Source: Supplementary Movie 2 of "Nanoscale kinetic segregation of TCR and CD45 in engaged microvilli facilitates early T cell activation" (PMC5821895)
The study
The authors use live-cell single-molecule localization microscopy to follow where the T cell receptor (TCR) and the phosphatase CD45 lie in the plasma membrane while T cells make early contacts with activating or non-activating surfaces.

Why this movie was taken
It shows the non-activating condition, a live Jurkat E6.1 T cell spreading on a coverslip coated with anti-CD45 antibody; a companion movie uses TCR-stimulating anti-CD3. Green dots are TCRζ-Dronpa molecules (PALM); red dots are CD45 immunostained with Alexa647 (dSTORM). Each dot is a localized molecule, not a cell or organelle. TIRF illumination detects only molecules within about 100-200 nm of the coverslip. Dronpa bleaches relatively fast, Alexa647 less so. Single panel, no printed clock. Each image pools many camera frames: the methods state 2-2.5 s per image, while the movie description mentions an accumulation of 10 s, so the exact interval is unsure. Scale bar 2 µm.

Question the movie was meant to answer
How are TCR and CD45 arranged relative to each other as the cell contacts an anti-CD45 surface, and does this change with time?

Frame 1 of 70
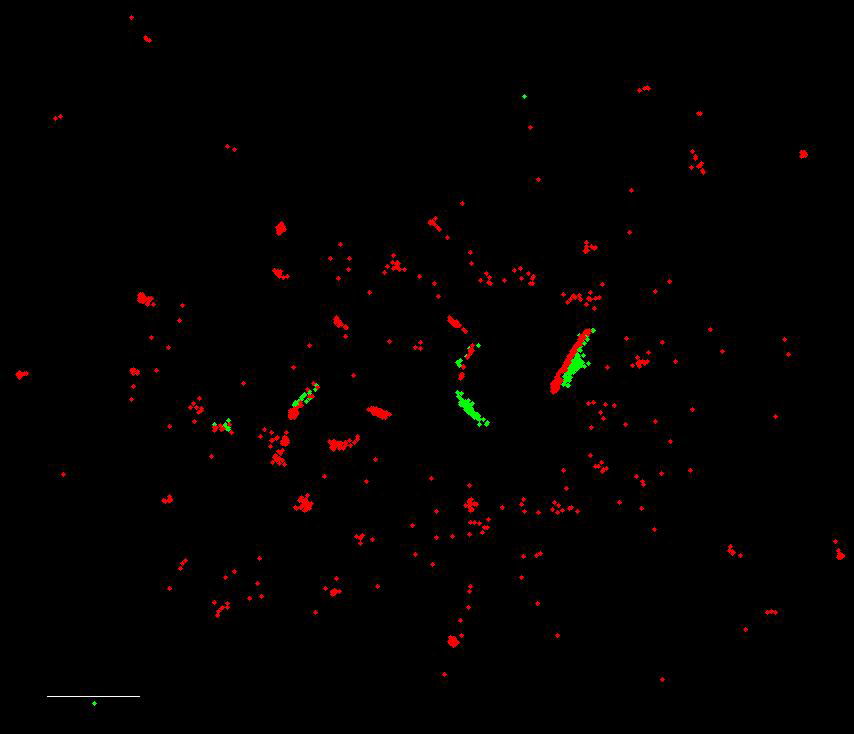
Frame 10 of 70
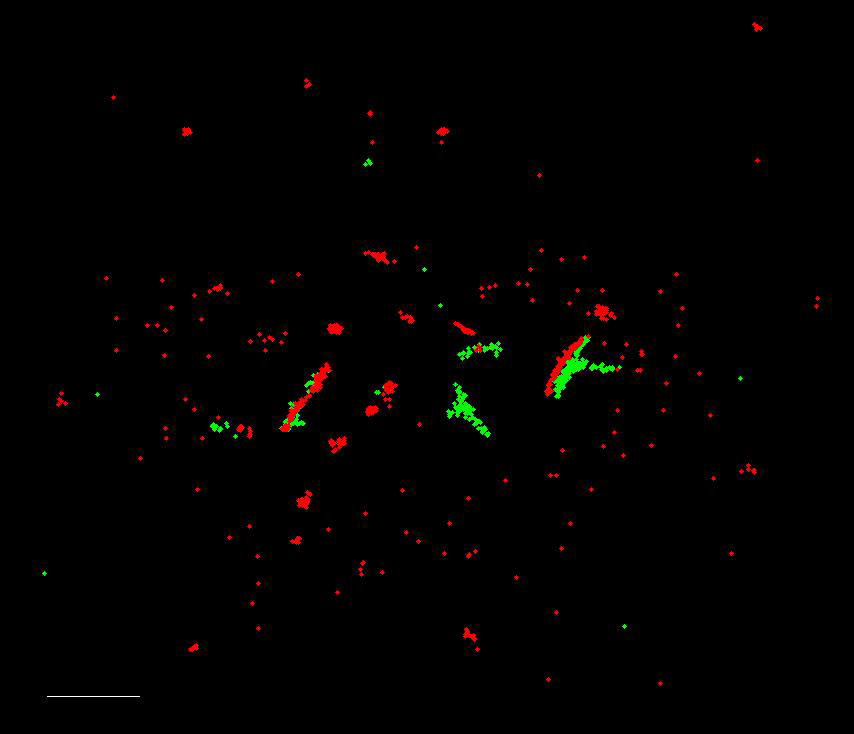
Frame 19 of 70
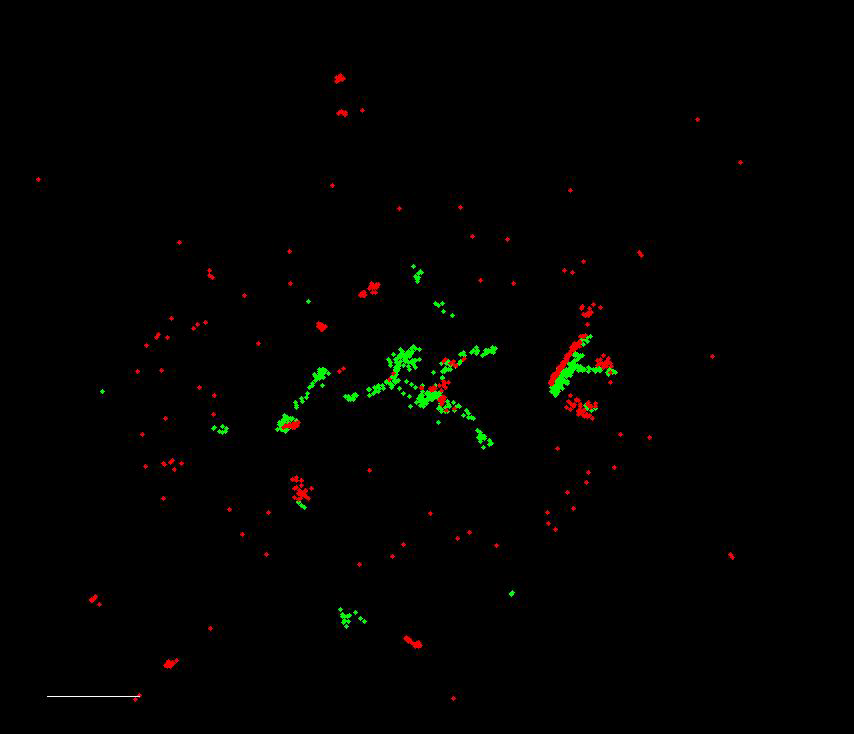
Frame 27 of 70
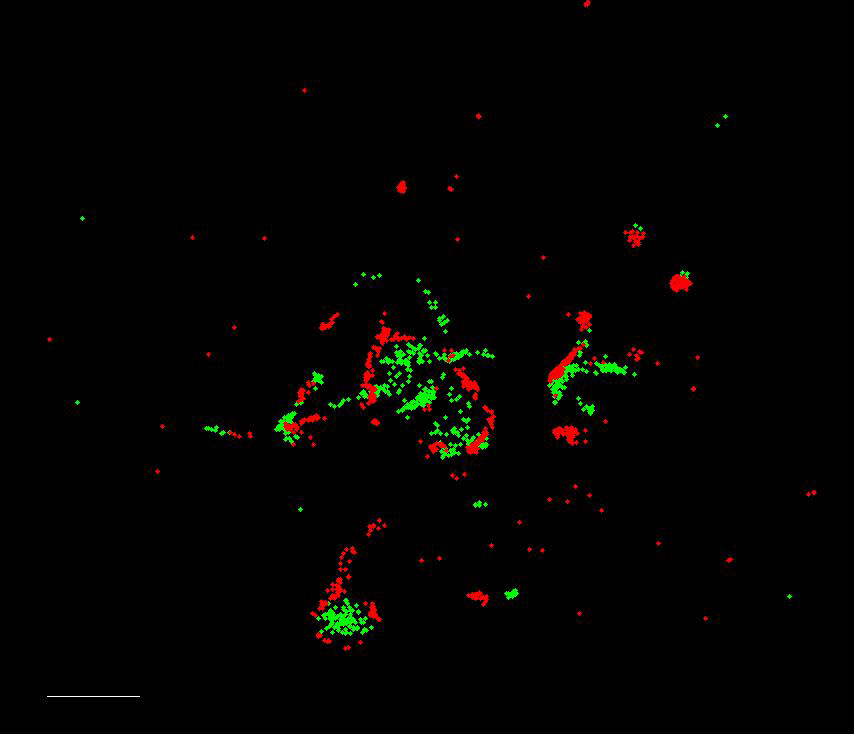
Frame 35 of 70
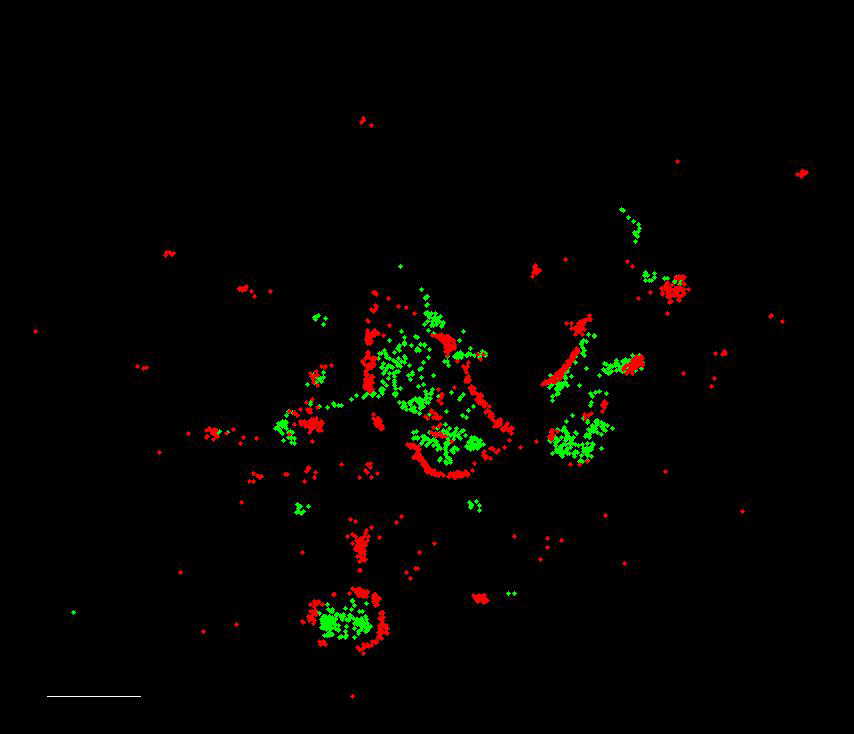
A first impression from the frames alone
CD45-to-TCR succession recurs at small contacts, not only at the two that form rings. Seen: a CD45 cluster between the far-side process and the lower contact stays in nearly the same place from frame 1 to about 18; TCR appears at its edge by 18-19 and outlasts it from about 20-22. The CD45 cluster beside the central rod (frames 1-12) gives way to a TCR strip by 14-16. A CD45 cluster (frames 22-28) precedes TCR at the start of the curved trail (30-34). Distal CD45 (frames 38-42) precedes a TCR tip at about the same place (44-47). With the lower and second contacts, this gives about six sites. Inference: a contact may mature through a fixed sequence, with loosely apposed CD45-bearing membrane detected first and tight TCR-bearing membrane later. The same order at very small sites suggests that a wide contact is not needed for the switch. Counterexample: a tiny TCR spot to the second-contact side of the lower contact is seen by frame 16, before the neighbouring CD45 cluster, which outlasts it.

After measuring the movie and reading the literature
CD45-then-TCR swaps: real but not a rule
In this one cell a patch of the phosphatase CD45 fades as T cell receptor appears 0.1-0.2 micrometres away at three small spots, but such swaps are no more frequent among all isolated spots than shuffled timing would give, so they do not show a fixed order.

The claim is that small contacts under this T cell repeat one order: CD45 first, TCR second, CD45 then lost. The decisive count goes against it. Among 39 isolated TCR onsets in this one cell, 7 show the swap and 6.0 are expected when onset times are shuffled; 7 others show CD45 only afterwards. Three further settings agree. The same test finds the three sites described here as clean, so it is not blind to them.

Those three sites are real. Between the far-side process and the lower contact, CD45 stays for 20 frames and drops to zero as TCR becomes steady. At the start of the curved trail CD45 falls from six dots to none at frame 30 as TCR takes over. At the outward tip the change comes at frame 47 after a short overlap. TCR settles 100-185 nm from the CD45 centroid. CD45 later returns at the first two. The rod-side site interleaves, a cluster beside the trail keeps both proteins, and at the lower contact TCR lands 477 nm from the CD45 centroid.

Across the image CD45 does come first in most grid squares, more than shuffling gives in most settings. Part of this is detection: frame 1 has about 282 CD45 and 35 TCR dots, and thinning CD45 weakens the tilt. CD45 clusters gain TCR more often than displaced points (26 of 127), but TCR clusters gain CD45 no less often (3 of 11). New TCR sites preceded by CD45 were 17 of 33, against 13.1 by chance.

The one anti-CD3 cell behaves differently: swaps exceed chance (24 of 122 against 14.3), and CD45 density peaks a frame before TCR, yet at about half of onsets CD45 stays. A CD45 rim advancing ahead of a growing TCR area would explain this; I did not test that mechanism. The zoom movies start too late, and one opens TCR-rich.

Membrane height and contact tightness are untested: there is no height signal, and the authors' heights come from cells fixed at four minutes. Exact carry-over by the authors' TCR memory filter is absent from this movie, but label loss and optical depth cannot be excluded.

The source paper reports the segregation, and a later paper shows small, non-signalling microvillar contacts excluding CD45. What remains is a count with a null result, in one cell. Deciding more needs swapped dyes, equalised detection, a membrane marker and several cells.

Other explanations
1. Fixed CD45-to-TCR maturation at contacts of every size (first reader; about 7%). For: A, C, D. Against: chance-level count of swaps, 7 of 39 with CD45 only after, coexistence beside C, interleaving at B, 80% of CD45 clusters gaining no TCR within 10 frames.
2. Outward segregation at spreading contacts, with a weak real order at small sites hidden by too few events (about 13%). For: Movie 1 and the grid tilt. Against: isolated sites give no excess in four settings; no CD45 ring was noted around A, C or D. With about 6 expected, a small excess could be missed.
3. Label behaviour as the main cause of these swaps (about 5%): a few blinking antibodies that bleach or detach, or anti-mouse secondary on the mouse antibody coating (reagents). For: near-constant 2-7 dots at A, then zero. Against: CD45 returns at A and C. No no-cell or label-swap movie is available, so not excluded.
4. Kalman memory on TCR only (used by the authors). Against here: green dot re-use between frames 0.011 against 0.009 jittered; 30% carry-over would give 0.301. Movie 1 has a small excess (0.024 against 0.007), so its persistence is less clean. Forms of filtering that do not repeat positions are not tested.
5. Drift: not corrected by the authors. The TCR spot near (512,593) stays within about 6 px through frame 30, and only one place was checked.
6. Deeper detection of red than green light: plausible, untestable here.

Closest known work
Nearest, opened: PMC5821895 (source). Same cell, same TCR/CD45 segregation without TCR ligand; it does not count which protein appears first per site. Left as new: only the count, which shows no excess of swaps at small sites here.
Opened in passages: PMC10036606. Microvillar contacts about 0.36 um across exclude CD45 before calcium release on null pMHC, so small, non-signalling contacts excluding CD45 is already known; differs in using bilayers with CD58, and the passages give no CD45-then-TCR arrival order.
Opened in passages: PMC8222282. CD45 pre-excluded from microvillus tips before antigen; would predict CD45-poor tips from the start, the opposite of a CD45-first stage.
Abstracts only: PMC8488633, PMC5900011, PMC11543436. Cited, not opened: Chang et al. 2016, Razvag et al. 2019.

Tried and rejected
First isolated-site test: rejected because it missed A and D; replaced by a check, which recovers them. Rotated or mirrored CD45 null: footprint not round, significance inflated; replaced by time shuffling. Exact Kalman carry-over: not found, with positive control. Matching Movie 4 to the lower contact: inconclusive, best matches rest on 7-10 points. Site coordinates C2 and D in a check were wrong, redone in a check. Not possible here: dye swap, raw localizations, membrane or height channel, more cells on anti-CD45.

